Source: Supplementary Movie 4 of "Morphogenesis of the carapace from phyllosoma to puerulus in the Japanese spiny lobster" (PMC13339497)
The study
The authors ask how the flat, planktonic final-instar phyllosoma larva of Panulirus japonicus becomes the three-dimensional puerulus in a single molt. They combine micro-CT and electron microscopy of fixed animals, video of living animals, and computer and paper models, with most attention to the carapace.

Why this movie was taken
It is part of the live observation of metamorphosis and covers the late stage; another movie covers the early stage. It shows one cultured, untreated animal in a single view. There is no stain or fluorescent marker: this is ordinary colour video, taken with a consumer video camera or a phone (which one is not stated), and the pale, translucent animal is seen against a dark background. Old cuticle may be present as well as the animal itself. No clock or scale bar is visible in the frames supplied, and frame interval and playback speed are not given. Many frames are repeats. Small white squares at the frame edges in the last frame are probably software handles, not part of the scene.

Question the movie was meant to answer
How do the body and its parts move, and does their shape or position change, during the late stage of this molt?

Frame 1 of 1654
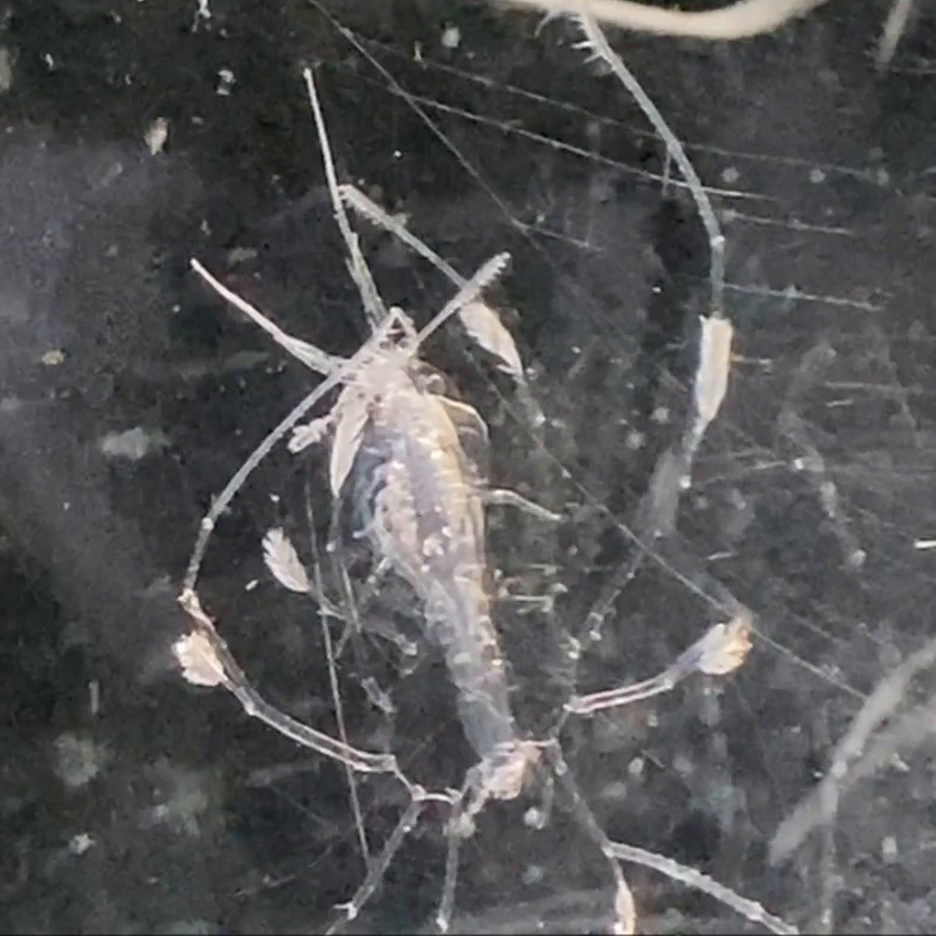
This is a Japanese spiny lobster at its most drastic molt, when the flat, leaf-like phyllosoma, a planktonic drifter, becomes the lobster-shaped puerulus, which swims to the coast and settles. In crustaceans generally, the epidermis lays down a new, folded, soft cuticle beneath the old one. The animal then splits the old cuticle, withdraws by muscular movement, and expands by taking up water and shifting hemolymph before the new cuticle hardens. Here the carapace must also change from a flat shield into a curved cover over the thorax. The movie asks how the body and its parts move and reshape late in this process.

The animal already has much of the puerulus plan: a narrow, deep cephalothorax tapering into a long abdomen, with antennae projecting from the head. It remains pale and translucent, consistent with thin, soft cuticle. Long, slender limbs bearing feathery exopods, the larval swimming branches, surround it, and several converge on a crumpled mass at the tail. These are probably old phyllosoma cuticle, gathered backward as the body withdrew, with the tail perhaps still engaged. A single frame cannot separate every shed limb from a living one, or show whether the carapace is still changing; movement will help.

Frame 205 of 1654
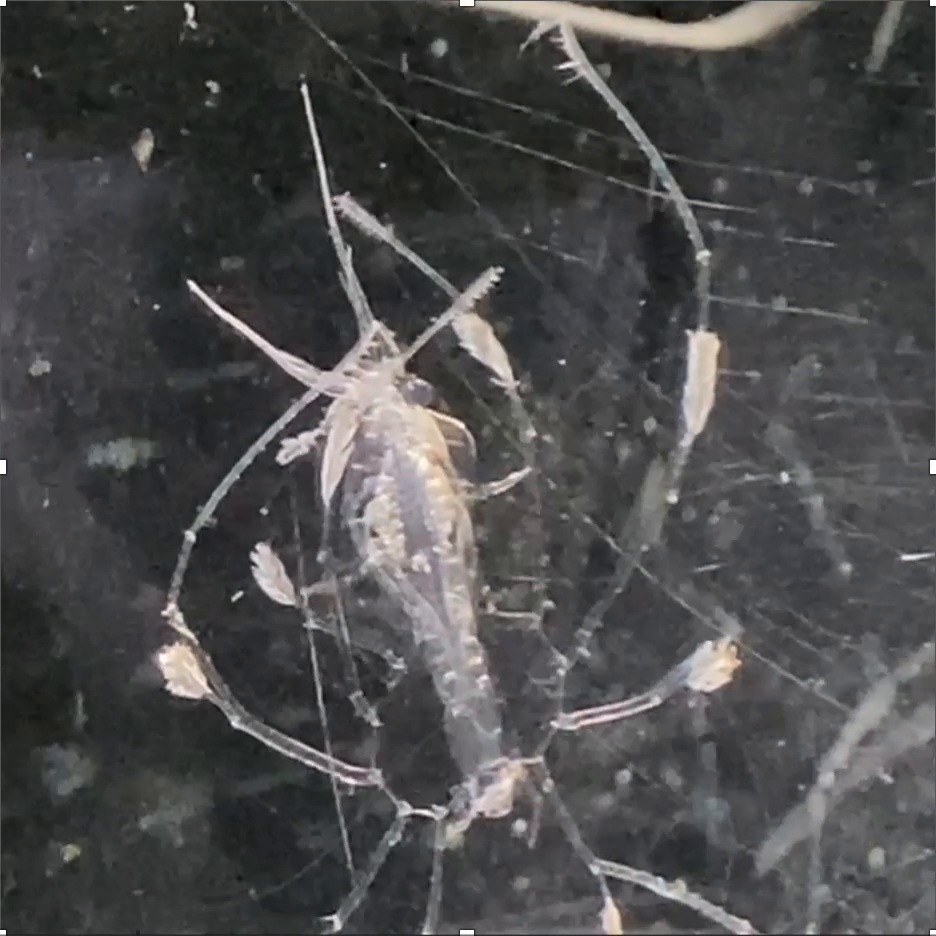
The animal is now moving its own legs inside a frame of limbs that do not respond, which supports reading those long, feathery limbs as cast cuticle. The first eighty or so frames repeat one still picture, so they say nothing about whether it was resting. Once real motion begins, a short walking leg beside the thorax first sweeps tailward and folds against the body, then swings out again and bends toward the head; a leg on the opposite flank reaches outward by the end. Thoracic muscles are probably working these legs through the soft new cuticle, to free them or to push against the old one. Meanwhile the exopod-bearing limbs keep their joint angles and only shift with the whole scene.

The cephalothorax also changes its appearance during the headward swing: the darker, banded flank is less exposed and the rounded eye beside the head is briefly half hidden, then shows clearly. A slight roll or muscular flexing is likelier than carapace reshaping, since the overall outline is largely kept. The tail stays against the crumpled mass, so this effort has brought no visible further withdrawal.

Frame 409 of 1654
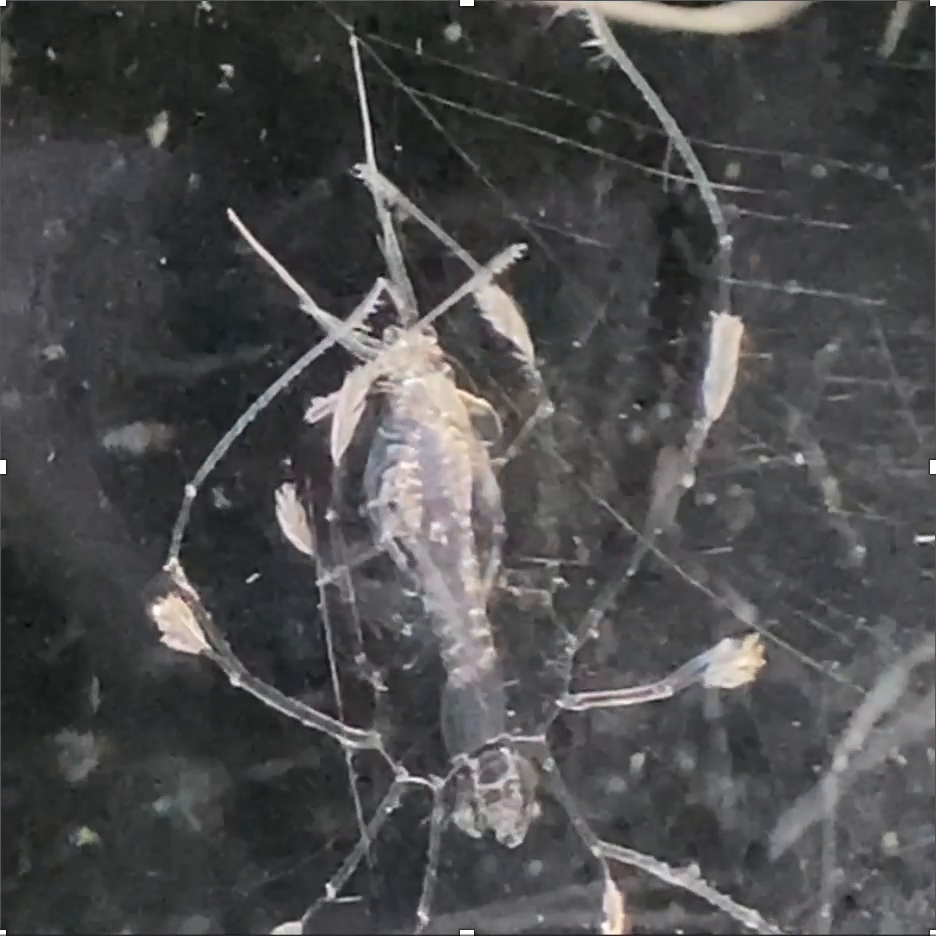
The puerulus first keeps working its walking legs, then makes one quick whole-body movement that opens the old abdominal cuticle behind its tail. For most of the interval the trunk and tail hold their places while a leg beside the thorax swings tailward and back out toward the head. This is repeated muscular effort, with no visible further withdrawal.

Late in the interval, the body axis straightens and the cephalothorax rolls, exposing the banded flank and hiding the eye. The antennae swing with the head while the cast limbs largely keep their arrangement. At the same time, the compact mass beyond the old limb bases unfolds into a lobed, ladder-like shape with cross-bars, as expected of the empty, segmented phyllosoma abdomen. A smooth, translucent end of the animal's own abdomen shows just ahead of it, probably the folded tail fan. Abdominal extension, or water pushed by it, may have opened the old cuticle.

The tail still meets the ring of old limb bases and is not clearly free, and the carapace's changed look fits rolling better than reshaping.

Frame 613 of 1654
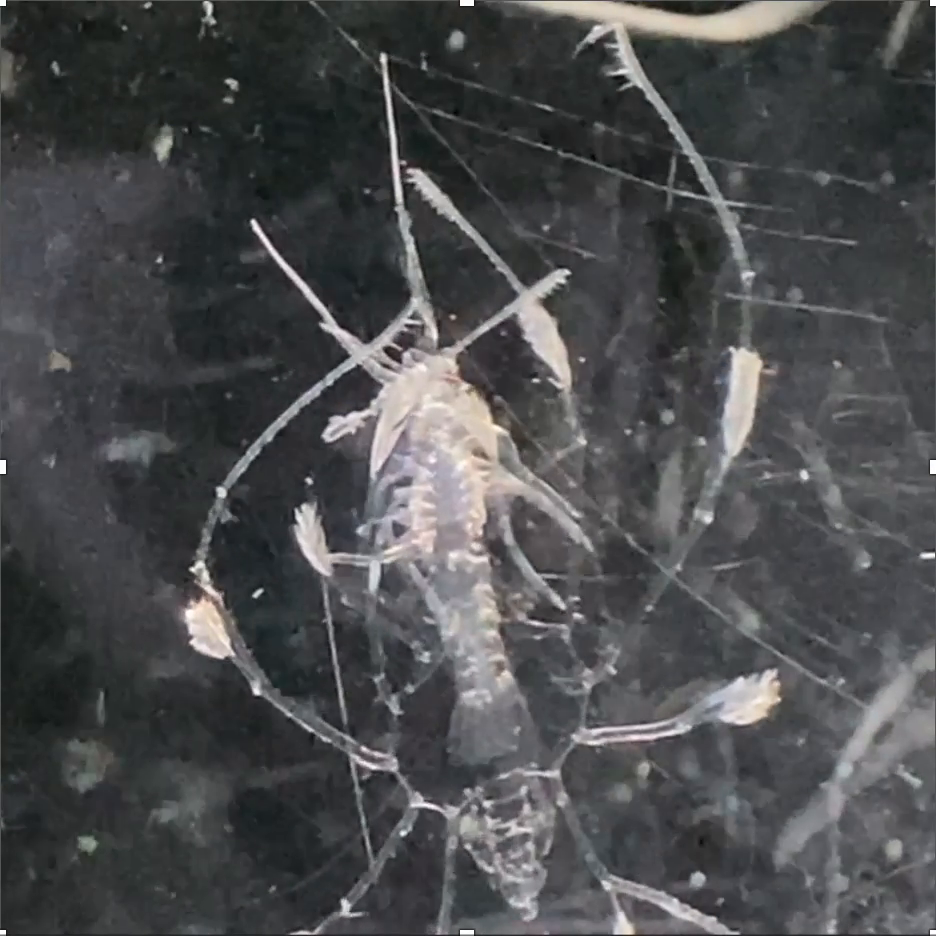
The puerulus is now recruiting more of its walking legs, and its tail fan comes clear of the old abdominal cuticle. At first single legs swing out and fold back against the thorax while the old cuticle behind the tail partly refolds. Then, in one quick movement of the whole body, several legs unfold on both flanks and stay spread, so thoracic muscles are probably extending limbs that had been packed along the body, with joints still flexible in soft cuticle.

During that movement the mass behind the tail stretches into a long, empty, tapered sleeve with segmental cross-bars, while the feathery cast limbs keep their angles. The smooth, translucent end of the abdomen widens tailward, briefly showing separate lobes, and then lies just ahead of the sleeve with a slight gap between them. This is probably the puerulus's own tail fan. Leg or abdominal movement may have pulled the sleeve open, or it may have recoiled as tension eased.

Thin connections could still hold the tail, and the carapace shows no clear reshaping.

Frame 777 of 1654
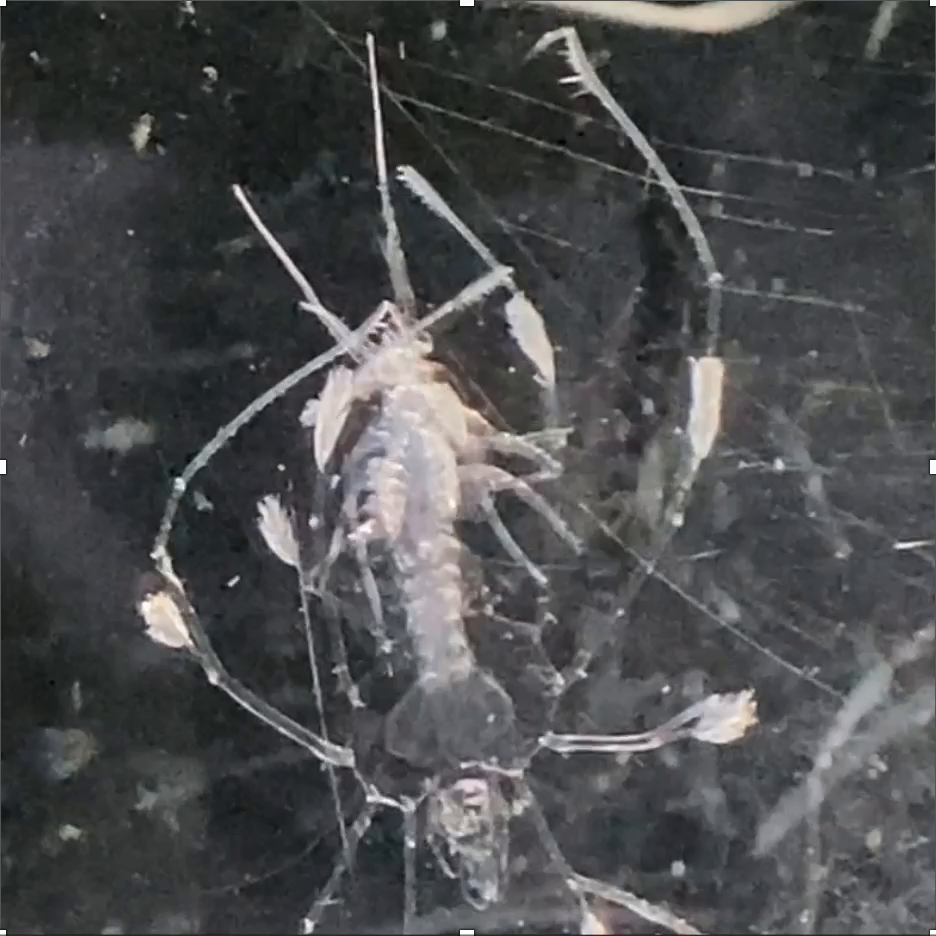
The puerulus now flexes its whole abdomen for the first time in this movie and then spreads its tail fan, the paddle it will use to escape. For most of the interval only the walking legs work: one folds back toward the thorax while those on the opposite flank lift and shift headward. Then, within about six to nine frames, the long abdomen shortens into a compact curl, the old sleeve jerks and is left behind, and the abdomen straightens again almost at once. Abdominal flexors followed by extensors probably drive this. The fan opens broad, smooth and translucent after the re-extension, just ahead of the sleeve and separated from it by a dark gap, so the tail is very likely already free.

The body also rolls, and a pale plate beside the head now stands away from the banded thorax. Its oblique, comb-like branches make it a feathery exopod of the cast rather than a lobe of the carapace, so the gap means the head and thorax have shifted away from old cuticle. The cast limbs largely keep their joint angles, so the effort is the puerulus's own.

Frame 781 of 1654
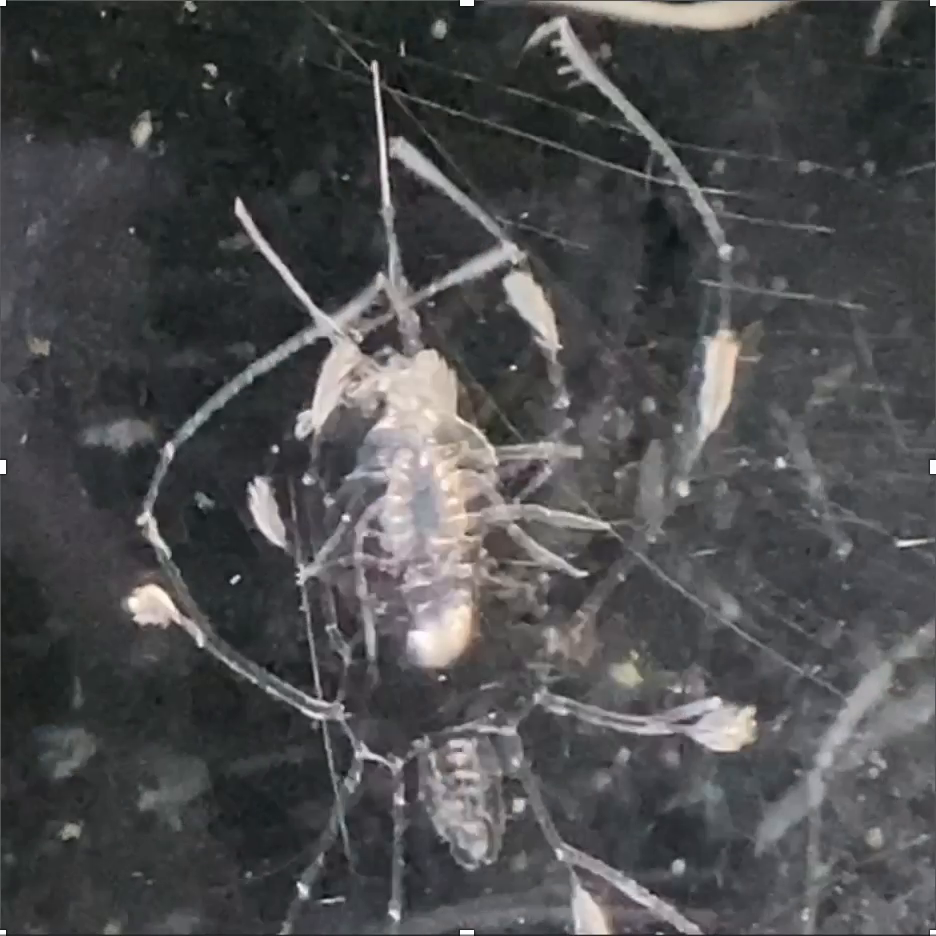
The puerulus makes a second, tighter abdominal flexion, resembling a lobster tail flip. Within about four frames the extended abdomen and open fan vanish from their place ahead of the sleeve, and the body now ends in a bright, rounded bend. Abdominal flexor muscles have probably curled the tail under the thorax, hiding the fan; foreshortening accounts for the shorter body.

The head slips tailward out from under the crossed cast limbs, while those limbs and the sleeve shift headward with their joint angles nearly unchanged. That opposite motion fits a tail stroke driving the animal backward and water or light contact pushing the cast forward. The sleeve is not dragged in with the tail, further evidence that the fan is free, though legs may still be snagged.

Paired segmental bands beside a dark midline now show along the thorax, probably leg bases or gills exposed by the body's tilt. The feathery exopod beside the head is left behind. Rounded, clear lobes with bright rims now stand out on both sides of the front of the thorax; they may be the sides of the new carapace, but the tilt alone could reveal them.

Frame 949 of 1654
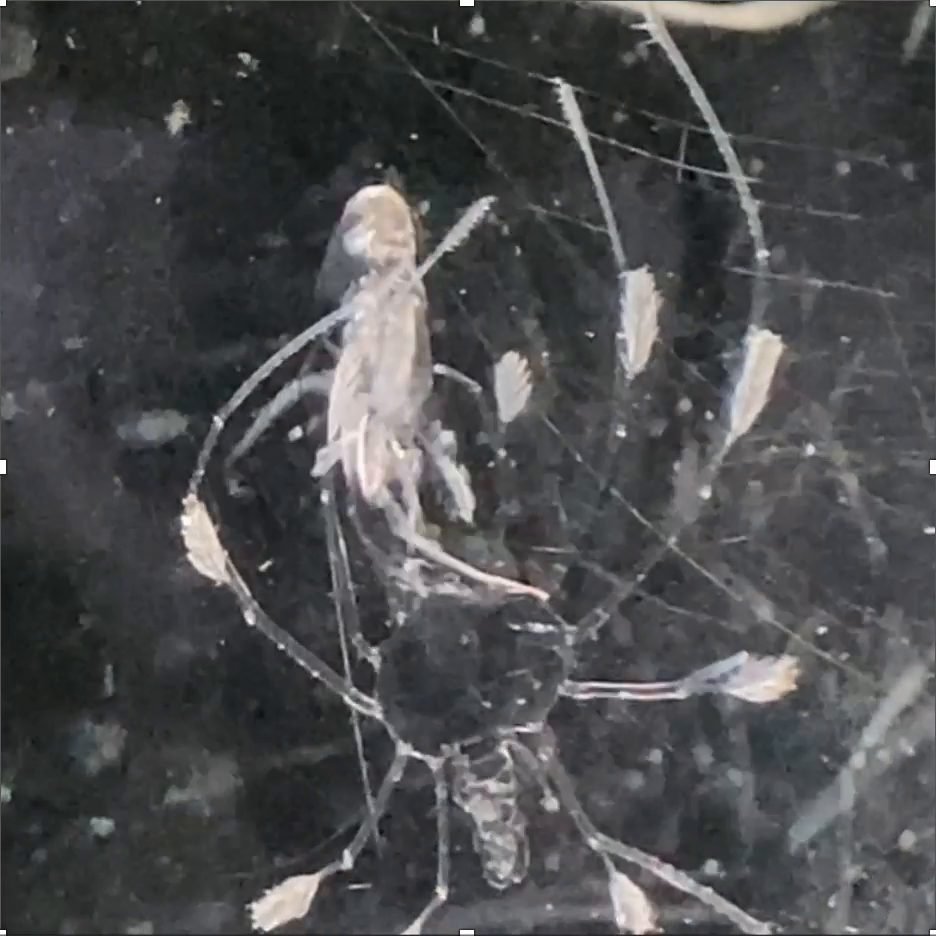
The puerulus now breaks out of its old position with a series of abdominal strokes and turns almost end for end, strong evidence that its trunk is free of the cast. At first it partly re-extends its abdomen, keeping the tail tip bent under, while the walking legs slowly spread and shift beside the exposed leg bases. Then it flexes sharply again and straightens at once, the abdomen swings sideways, and the legs bunch on the opposite flank. Another tight curl turns the trunk past the old thorax, and a blurred swing completes the reversal. The rounded end leading away from the old sleeve is probably the flexed abdomen, with an antenna trailing back toward the cast. Abdominal strokes and leg pushing probably combine to produce this turn.

The cast barely follows: its limb bases ring an empty, transparent old thorax, with the segmented sleeve, the old abdomen, still attached. One cast limb crosses the body, so local snagging remains possible.

The feathery exopods that lay beside the head stay with the cast as the head moves away. Carapace reshaping remains undetectable through this turn.

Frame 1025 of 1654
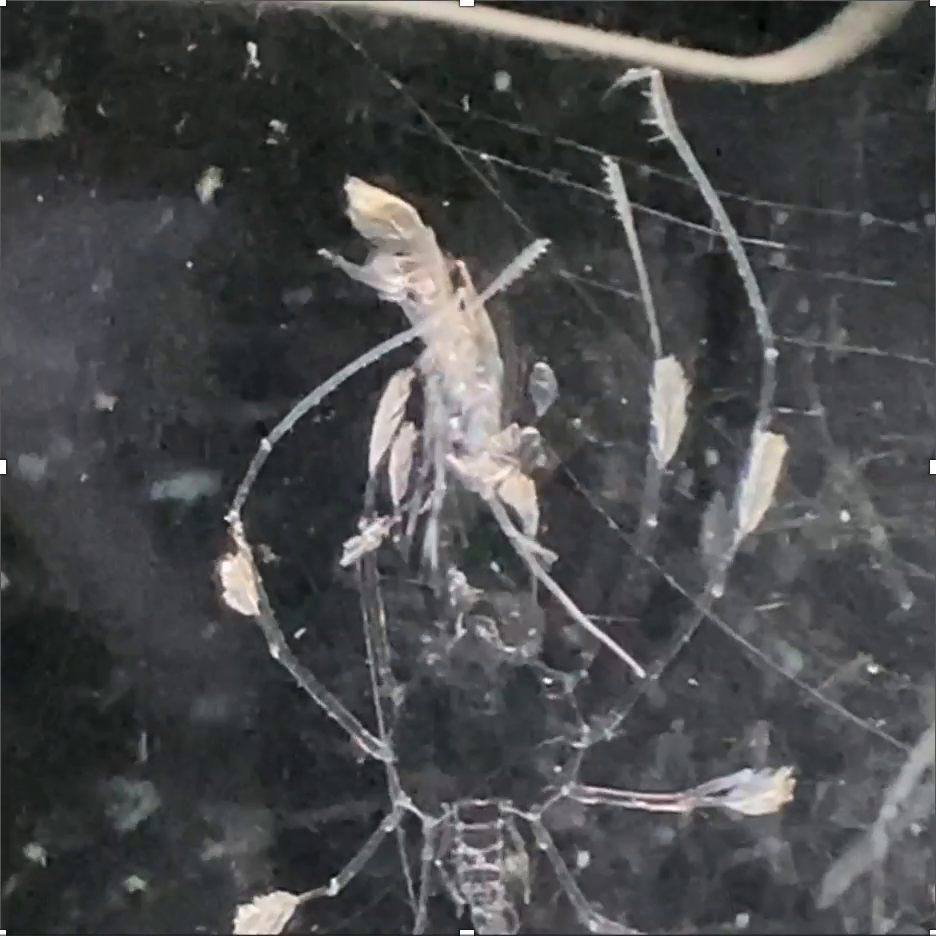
The puerulus is now straightening its abdomen and deploying what are probably its pleopods, the paired abdominal paddles that propel it in this stage. Abdominal extensor muscles seem to pull the curled tail open over the first half of the interval, turning the rounded end into a long, tapering abdomen; this supports my earlier reading of that end. A row of short, fringed lobes then stands out along its underside, and by the end they have swung together into a cluster. A first pleopod stroke is likely, though one swing does not show rhythmic swimming.

The body shifts slightly farther from the old thorax, tail first. The cast limb crossing it partly follows, so contact or snagging persists even with the trunk free.

Two clear, hollow-looking ovals appear beside the body, near the head. They may be old eye cuticle, or bubbles. The trunk has rolled toward a side view, and no separate carapace reshaping can be detected.

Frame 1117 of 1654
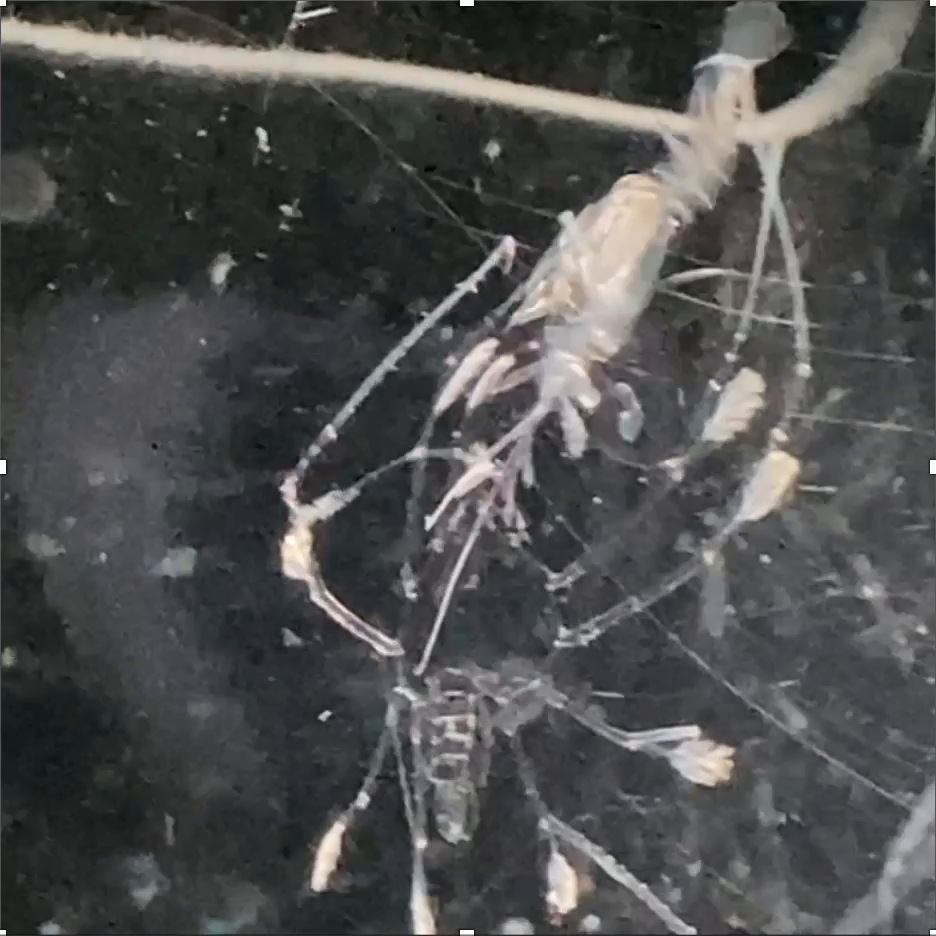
The puerulus straightens its abdomen, strokes with it and backs away tail first, towing its cast. The fringed, bent abdomen first swings out in a blur and unrolls to full length, with its pleopods splayed along the underside. Within about three frames it then snaps back into a tight curl, and the trunk swings over. Abdominal extensors probably set up this stroke and flexors deliver it. Against an almost still background, the old thorax and sleeve follow in the same direction by roughly the sleeve's own length, so some tether or snag still links the two. The old limb that crossed the trunk has slipped off, so that particular hold is broken. The abdomen afterwards extends again, slowly this time, into a long, segmented tail.

At the end the abdomen blurs once more, with a translucent fan open at the tip. The thorax turns its banded leg bases out of view, probably by rolling, and shows a broad, smooth, rounded carapace with a rear margin over the abdomen's base. This is the clearest view of the puerulus's three-dimensional shield, but not evidence that it reshaped now. One clear oval hangs from the head on a short stalk and travels with it, favouring an eye or the old cuticle of the stalked larval eye over a bubble.

